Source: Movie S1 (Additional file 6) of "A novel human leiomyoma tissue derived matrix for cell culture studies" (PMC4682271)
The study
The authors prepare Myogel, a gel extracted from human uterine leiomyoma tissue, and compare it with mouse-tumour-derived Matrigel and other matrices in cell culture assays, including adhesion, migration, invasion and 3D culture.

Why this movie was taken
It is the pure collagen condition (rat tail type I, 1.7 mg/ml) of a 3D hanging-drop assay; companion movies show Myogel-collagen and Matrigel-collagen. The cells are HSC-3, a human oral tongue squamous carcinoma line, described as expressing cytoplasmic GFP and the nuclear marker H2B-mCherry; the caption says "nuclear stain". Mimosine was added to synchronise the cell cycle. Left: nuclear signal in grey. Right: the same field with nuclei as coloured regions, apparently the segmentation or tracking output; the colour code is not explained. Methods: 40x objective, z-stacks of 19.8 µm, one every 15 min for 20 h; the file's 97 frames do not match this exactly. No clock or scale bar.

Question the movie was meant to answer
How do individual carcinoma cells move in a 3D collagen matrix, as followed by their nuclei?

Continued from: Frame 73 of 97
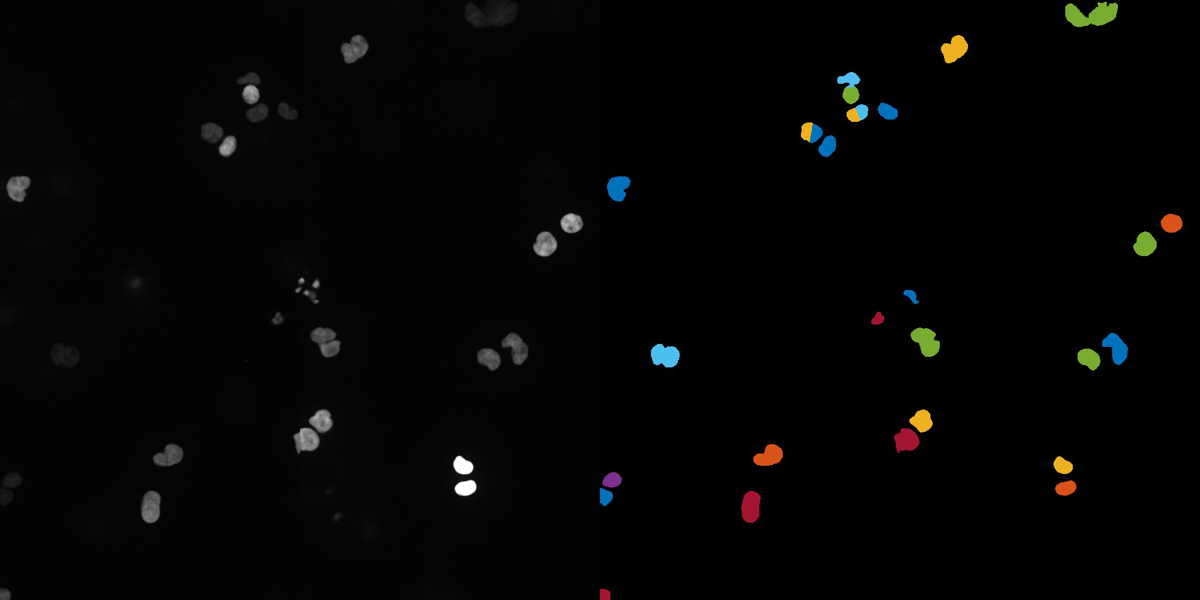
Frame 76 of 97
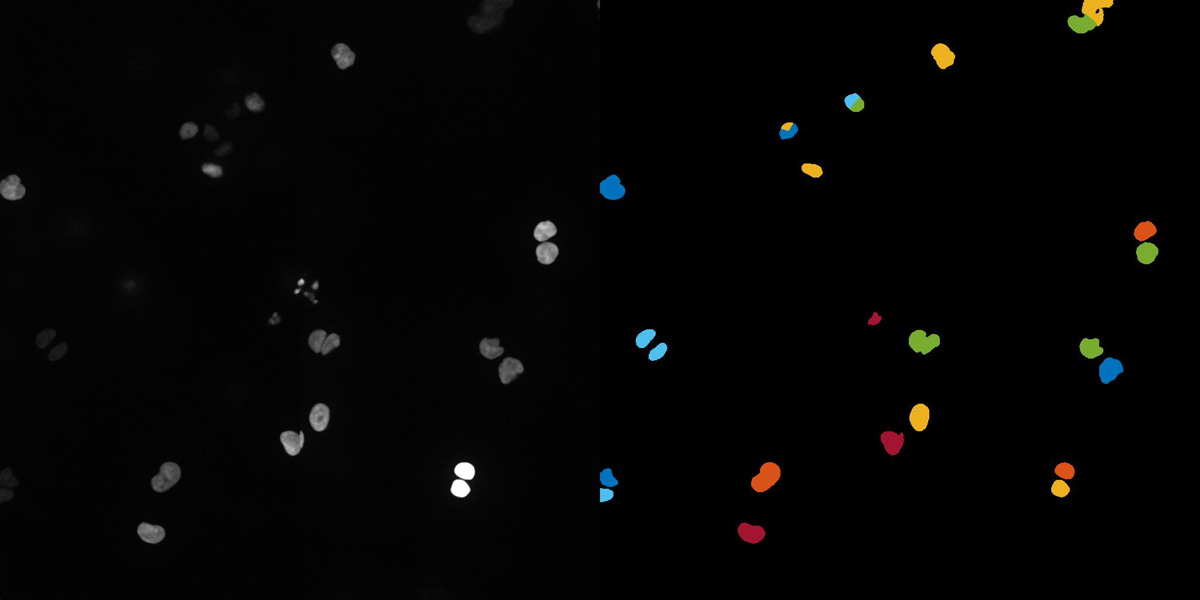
Several HSC-3 pairs keep spinning, and others change spacing, showing that internal motion and migration are still only loosely coupled. The very bright daughters make about a half-turn in 45 minutes while staying together. The right-hand pair also keeps reorienting, possibly by another three-quarters turn, although 15-minute sampling leaves the direction uncertain. The upper-right pair first spreads slightly, then closes to contact, as cells pulling on a shared adhesion or matrix could do.

The dim left nuclei separate in view into two ovals without condensing, as expected if they are the sisters of the division seen there hours earlier and had been overlapping. The nuclei below the central pair also develop a gap.

Both lower-left cells move toward the lower border, the lower one advancing about a diameter late and reorienting from lengthwise to crosswise. The upper-left cluster spreads and dims abruptly, probably partly by shifting in depth; tracking now retains only three regions.

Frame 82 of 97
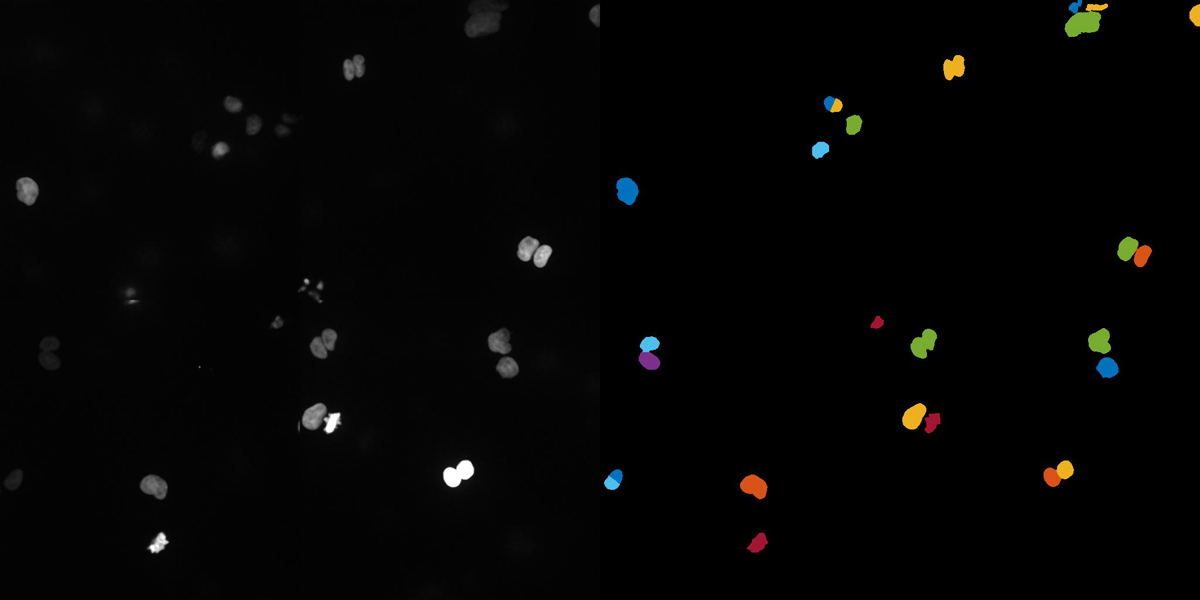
Two HSC-3 cells enter mitosis while their neighbours stay in interphase. The lower of the lower-left cells goes from a smooth nucleus to bright clumps and then a bar within about half an hour, consistent with prometaphase and a metaphase plate. Its migration nearly stops, as expected if rounding weakens its grip on the matrix. About 15 minutes later, one of the pair below the central nuclei follows the same course, its chromatin swinging around its partner as it condenses. The plates then persist for about half an hour or more, and neither has visibly separated into daughters, so chromosome attachment may still be incomplete.

Nuclei sharing cytoplasm usually enter mitosis together, so the unchanged partner favours two separate cells over the shared cell I had allowed. Pair rotation therefore need not mean binucleate cells.

The upper daughters open into two parallel ovals without condensing, supporting two nuclei under one label, though not settling whether they share a cell. The upper-left cluster fades further, then about six nuclei reappear, supporting a shift in depth.

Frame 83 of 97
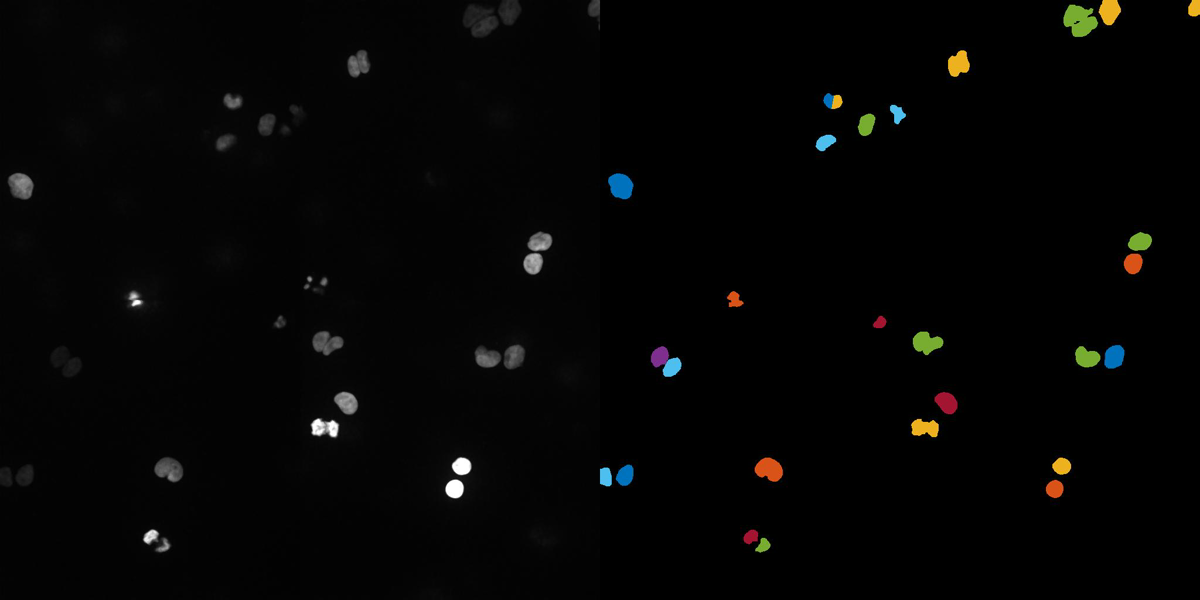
Both HSC-3 cells that had formed plates now pull their chromatids apart within a single sampling step, after holding the plate for roughly 45 minutes to an hour; separation is thus far faster than the wait before it, as expected once the spindle checkpoint is satisfied. The lower-left cell is further along: its plate is replaced by two bright bodies on either side of its former plane, with a narrow gap, as in anaphase. The cell below the central pair shows two ragged masses still joined, probably earlier anaphase, although lagging chromatin is possible. Both axes lie roughly perpendicular to the previous plates, supporting bipolar spindles.

The second cell's partner stays smooth through its division, strengthening the case for separate cells, and swings around it by about a diameter or more. Their labels swap, so the tracks would exchange two histories. The upper of the lower-left cells moves nearly a diameter away from its dividing neighbour, showing that interphase cells remain mobile.

Several other pairs turn by roughly a quarter-turn without dispersing. The left-hand remnant sharpens again, and its two specks lie on either side of an image seam, so they are probably one compact body; it still shows no recovery, favouring death.

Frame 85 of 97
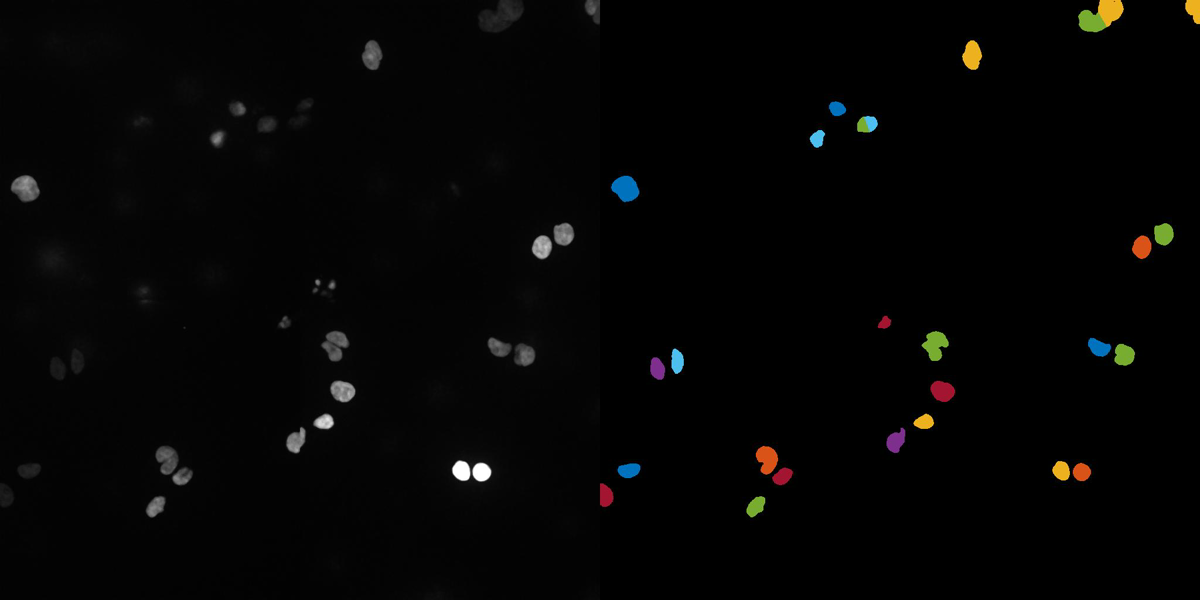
Both dividing HSC-3 cells finish separating their chromosomes, and within about half an hour the daughters are rebuilding nuclei. In each, two compact bars first move apart on opposite sides of the old plate; by the next sample they are broader and dimmer, as expected when chromatin decondenses after telophase. The ragged central masses separate cleanly enough to support bipolar segregation. The thin tip on one daughter lies on an image seam, so it is probably a displaced piece of the nucleus rather than a trailing chromatin strand.

The lower-left sisters keep parting, to about one and a half nuclear diameters, and one comes to rest beside the interphase neighbour. That neighbour's nucleus curls into a hook, but its concavity faces away from the newcomer, so internal cytoskeletal forces seem likelier than direct pressure.

The very bright pair turns steadily by roughly a quarter-turn, and the right-hand pair also swings, though the sampling leaves its final direction uncertain. The upper daughters merge into one oval outline, probably overlapping in depth.

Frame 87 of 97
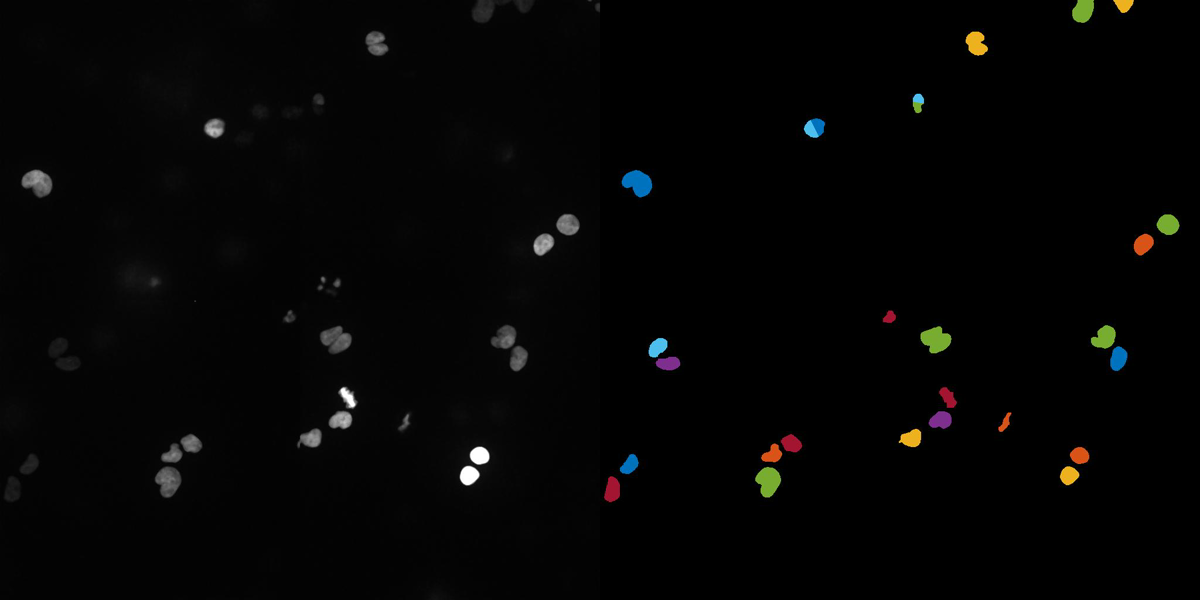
The interphase partner of the cell that just divided now enters mitosis itself, about an hour and three quarters after that cell condensed. Its smooth nucleus becomes bright clumps within one sample and a thin bar by the next, consistent with prometaphase and a metaphase plate. This staggered entry still favours separate HSC-3 cells; they may be sisters with nearly matched cycles. The earlier cell's daughters keep enlarging; they crowd together, then part slightly, leaving their individual paths uncertain.

In the lower-left trio, the farther new sister moves more than a diameter back, slipping between its sister and the interphase cell. The latter then shifts past them, so separation after division is reversible, and swapped labels misstate this exchange.

A thin, bright-edged bar of chromatin comes into focus above the very bright pair, where a blurred patch lay one sample earlier; it could be a metaphase plate edge-on or a deformed nucleus entering the slab. The very bright and right-hand pairs keep turning, while the upper daughters' cleft reopens. Two upper-left bright nuclei seem to become one under two labels, probably by overlapping.

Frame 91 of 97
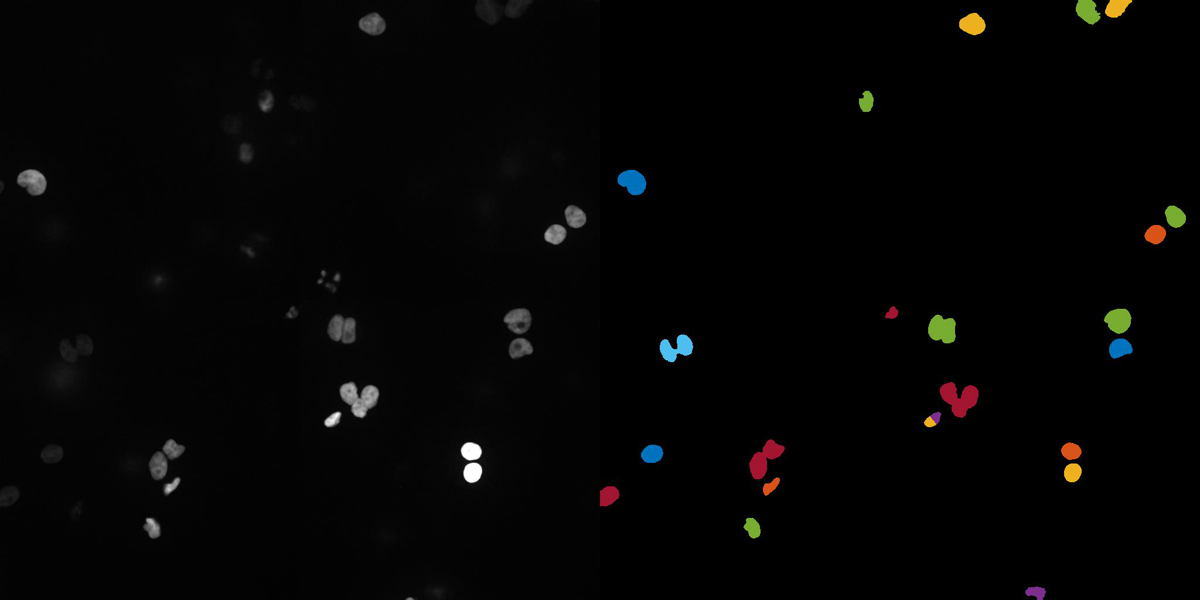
The last interphase cell in each of the two proliferating HSC-3 groups has now divided. Below the central pair, the plate noted earlier persists for about half an hour, then its chromatids separate within one sampling step as two bright bars on opposite sides of the old plane. Four nuclei result, though three touch under one label, so individual parentage is uncertain.

In the lower-left group, the migrating interphase cell condenses to a plate and reaches anaphase within about 45 minutes. Its daughters are about two nuclear diameters apart 15 minutes later, probably carried beyond spindle separation by cell elongation or early migration. It trails its neighbour's division by nearly two hours, so cycles are only loosely matched.

The thin bar above the very bright pair gives way in one step to two faint bodies just over a nuclear diameter apart, on opposite sides of its old plane, then both leave the slab; it was probably another dividing cell. The upper-left bright nuclei briefly reappear separately, supporting overlap, before the group fades, probably in depth. The very bright pair swings back and forth, so its rotation is not sustained in one direction.

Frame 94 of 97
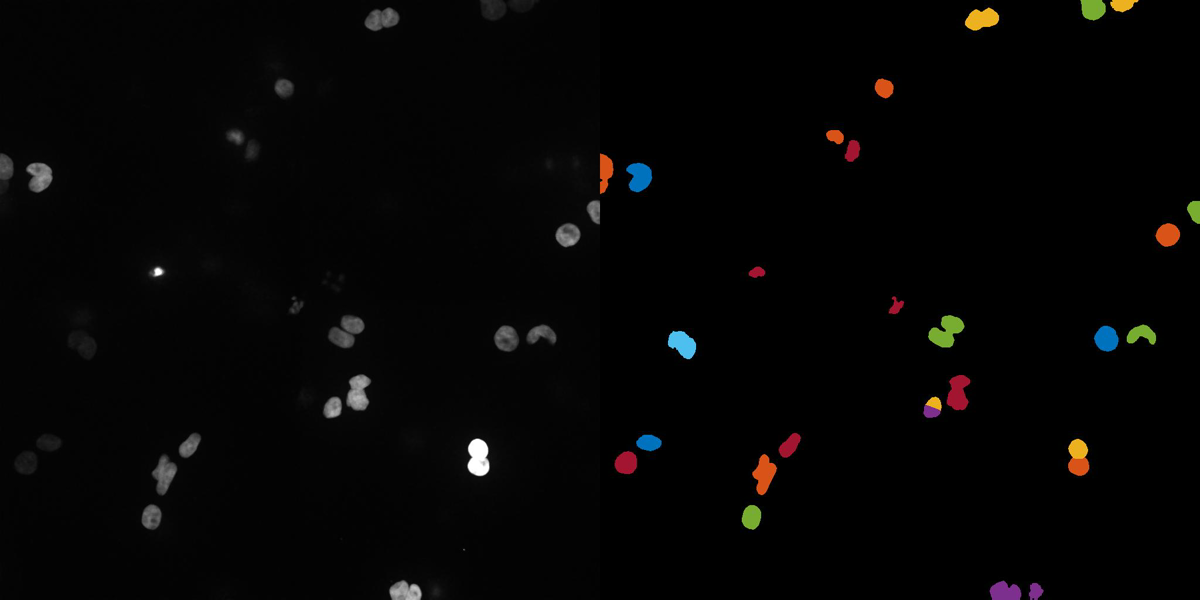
The newly divided HSC-3 cells return to interphase, and motility resumes among them. Below the central pair, the bright anaphase bar becomes a broad, dimmer nucleus within about 15 minutes as its chromatin decondenses, and the four nuclei crowd together before one group pulls slightly away. In the lower-left group, one nucleus joins the lowest, then apparently returns to its neighbours 15 minutes later, so contacts stay reversible. No new mitosis is evident.

The clearest directed movement is at the lower left edge, where a dim nucleus travels about one and a half diameters in half an hour and stops beside the neighbour it had touched about an hour earlier. A contact that was never fully lost, a shared track or chance could explain this return.

The right-hand pair swings while deep nuclear clefts form and smooth out within 15 minutes, probably from shifting cytoskeletal forces. The tracking gives the very bright pair a half-turn in one direction, but its nuclei look too alike to confirm this. The left-hand remnant sharpens again as a compact speck, fitting pyknotic chromatin.

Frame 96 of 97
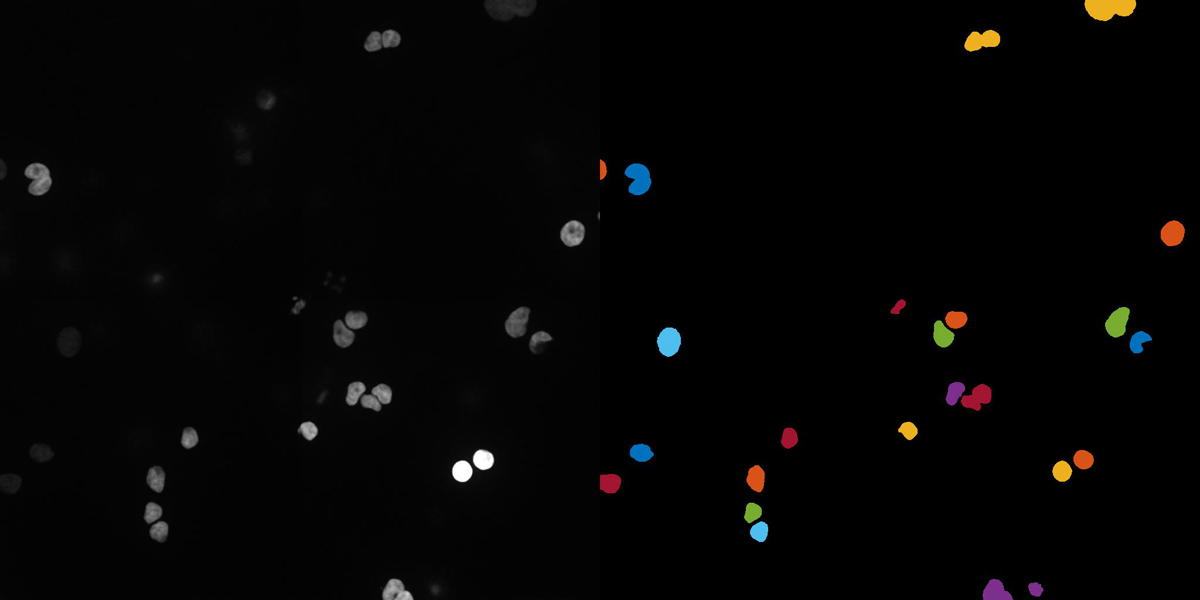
HSC-3 daughters are now spacing out, by migration and rearrangement, with no new mitosis. Below the central pair, one of the four nuclei moves out ahead and ends about a diameter or more from the other three; which daughter left is uncertain, and the small tip on its outward side lies on an image seam, so it does not report pulling. In the lower-left group, the irregular body resolves into two nuclei, the lower of which joins the lowest cell, making a loose column of four, as two divisions predict. Labels there may have swapped.

The upper daughters travel together, about one nuclear diameter inward over half an hour, so a paired state need not prevent translocation. The dim pair at the lower left edge parts again, weakening any idea of lasting attraction. The very bright pair opens a narrow gap as it turns, favouring two separate cells. The right-hand pair also reorients, its direction ambiguous. The left-hand remnant fades, while the central fragments persist, still fitting death.

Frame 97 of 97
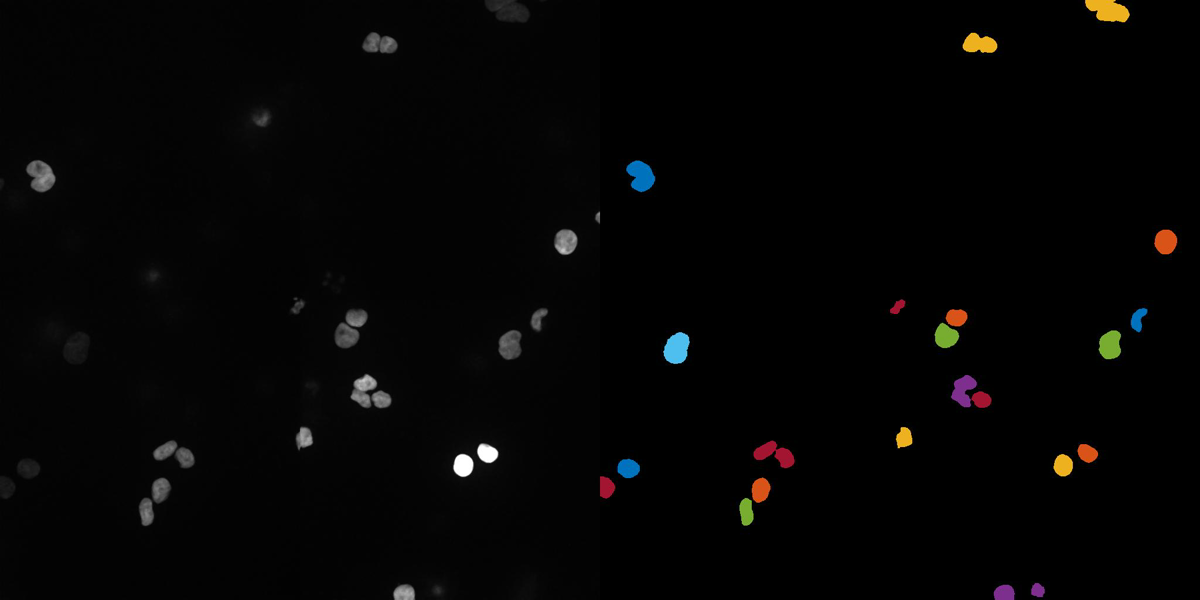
The HSC-3 cells keep rearranging locally in this last step, with no new mitosis. The lower-left group changes from a loose column into two touching upper nuclei with two more below. The three lower cells probably advanced by about one nuclear diameter toward the uppermost, although cells could have passed one another. The tracking gives both upper nuclei one label and so drops one of the four cells.

Below the central pair, three nuclei reshuffle while the outlier stays apart, so it has not rejoined them; its angular outline is cut by an image seam. The dim pair at the lower left edge closes up again, so its spacing fluctuates without clear attraction. The right-hand pair swings about a quarter-turn, its smaller nucleus thinning to a crescent, probably through cytoskeletal deformation or tilting. The very bright pair keeps its gap.

Across the movie, these carcinoma cells divide from the first frames on and continually exchange neighbours in pure collagen, but few travel far. One field without replicates cannot attribute this to missing basement-membrane components.

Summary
HSC-3 nuclei, seen through chromatin signal presumably from H2B-mCherry, report cell position, division and death in a collagen gel; the actomyosin, integrins and fibres thought to drive movement are not visible. Times assume 15 min per frame (24 h in total; a 20 h recording would shorten them by about a sixth). Cells divided from the first frames on: more than twenty chromatin separations are visible, several in cells passing through the edge of the imaged slab, so mimosine did not hold this culture at G1/S during filming. In clear cases chromatin condensed, held a plate for about half an hour to an hour, then separated within one 15-minute step. One central nucleus stayed granular from about 6 h and broke into compact bodies by about 8 h, probably dying during or after a failed mitosis; the fragments remained, though dimmer, to the end. The upper-left trio divided in sequence at about 14.5–16 h, and two lower groups at about 19–22.5 h. Many daughters stayed paired, turning around each other, while others separated, rejoined or exchanged neighbours. Staggered mitosis within one pair favoured separate cells over a binucleate cell there. By the end, local groups had grown, but few cells had travelled far. Some disappearances reflect leaving the imaged slab, and tips, slivers and notches on the two stitching seams across the field are not nuclear shapes.

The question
The movie answers partly. HSC-3 cells move mostly over short distances: their nuclei pivot, deform, separate and regroup, with occasional shifts of one or two nuclear diameters. Two pairs that could be followed for most of the movie ended only one to two diameters from where they were first measured. Frames 46–50 show the upper-left trio exchanging places, frames 67–73 the lower-left cells separating and moving, frames 67–76 pair rotation, and frames 94–97 local dispersal. Mitosis has no single effect on position: one cell nearly stopped as it formed a plate (frame 82), whereas an apparently single condensed cell was displaced about five diameters in an hour before dividing (frames 27–32), and spindle separation itself displaces daughter nuclei.

Speed and persistence are not reliable here: depth changes hide cells, labels merge or swap, and timing and scale are uncertain. Collagen and cell outlines are invisible, so the migration mode is unknown. The companion movies show one field each with different cell numbers, so effects of matrix composition need replicate fields.

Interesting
1. Pairs rotate at very different rates. The right-hand pair changes its axis by about 80 degrees per 15-minute sample, the very bright pair by about 35 and the upper-right pair by about 20 (medians). Daughters may adhere while cytoskeletal forces turn them, limiting dispersal. Rotation is fairly certain; sustained direction is not, because the fastest pair is close to the sampling limit and the very bright pair swung back and forth. Faster imaging with membrane and junction markers, plus myosin or cadherin inhibition, would test this.

2. Neighbours divide at similar times. The upper-left trio divided within about an hour and a quarter, while the cells within each lower group were staggered by nearly two hours. Shared ancestry could match cycles; mimosine release or chance could too. I am confident of the timing, but unsure of the cause. Lineage tracking with a FUCCI reporter, with and without mimosine, and comparison with randomly paired cells would separate these.

3. Some mitoses have three-armed plates. The clearest (frames 43–47) began from a large, clefted nucleus, passed through three chromatin masses and ended as two nuclei that stayed paired; another appeared near frame 6. I am confident of the figures, less so of the cause. In other lines, binucleate cells often form multipolar spindles (PMC11287020), extra poles often coalesce, and multipolar segregation often ends without cytokinesis (PMC2719800). Centrosome, tubulin and membrane markers would show how many poles formed and whether the cytoplasm divided.

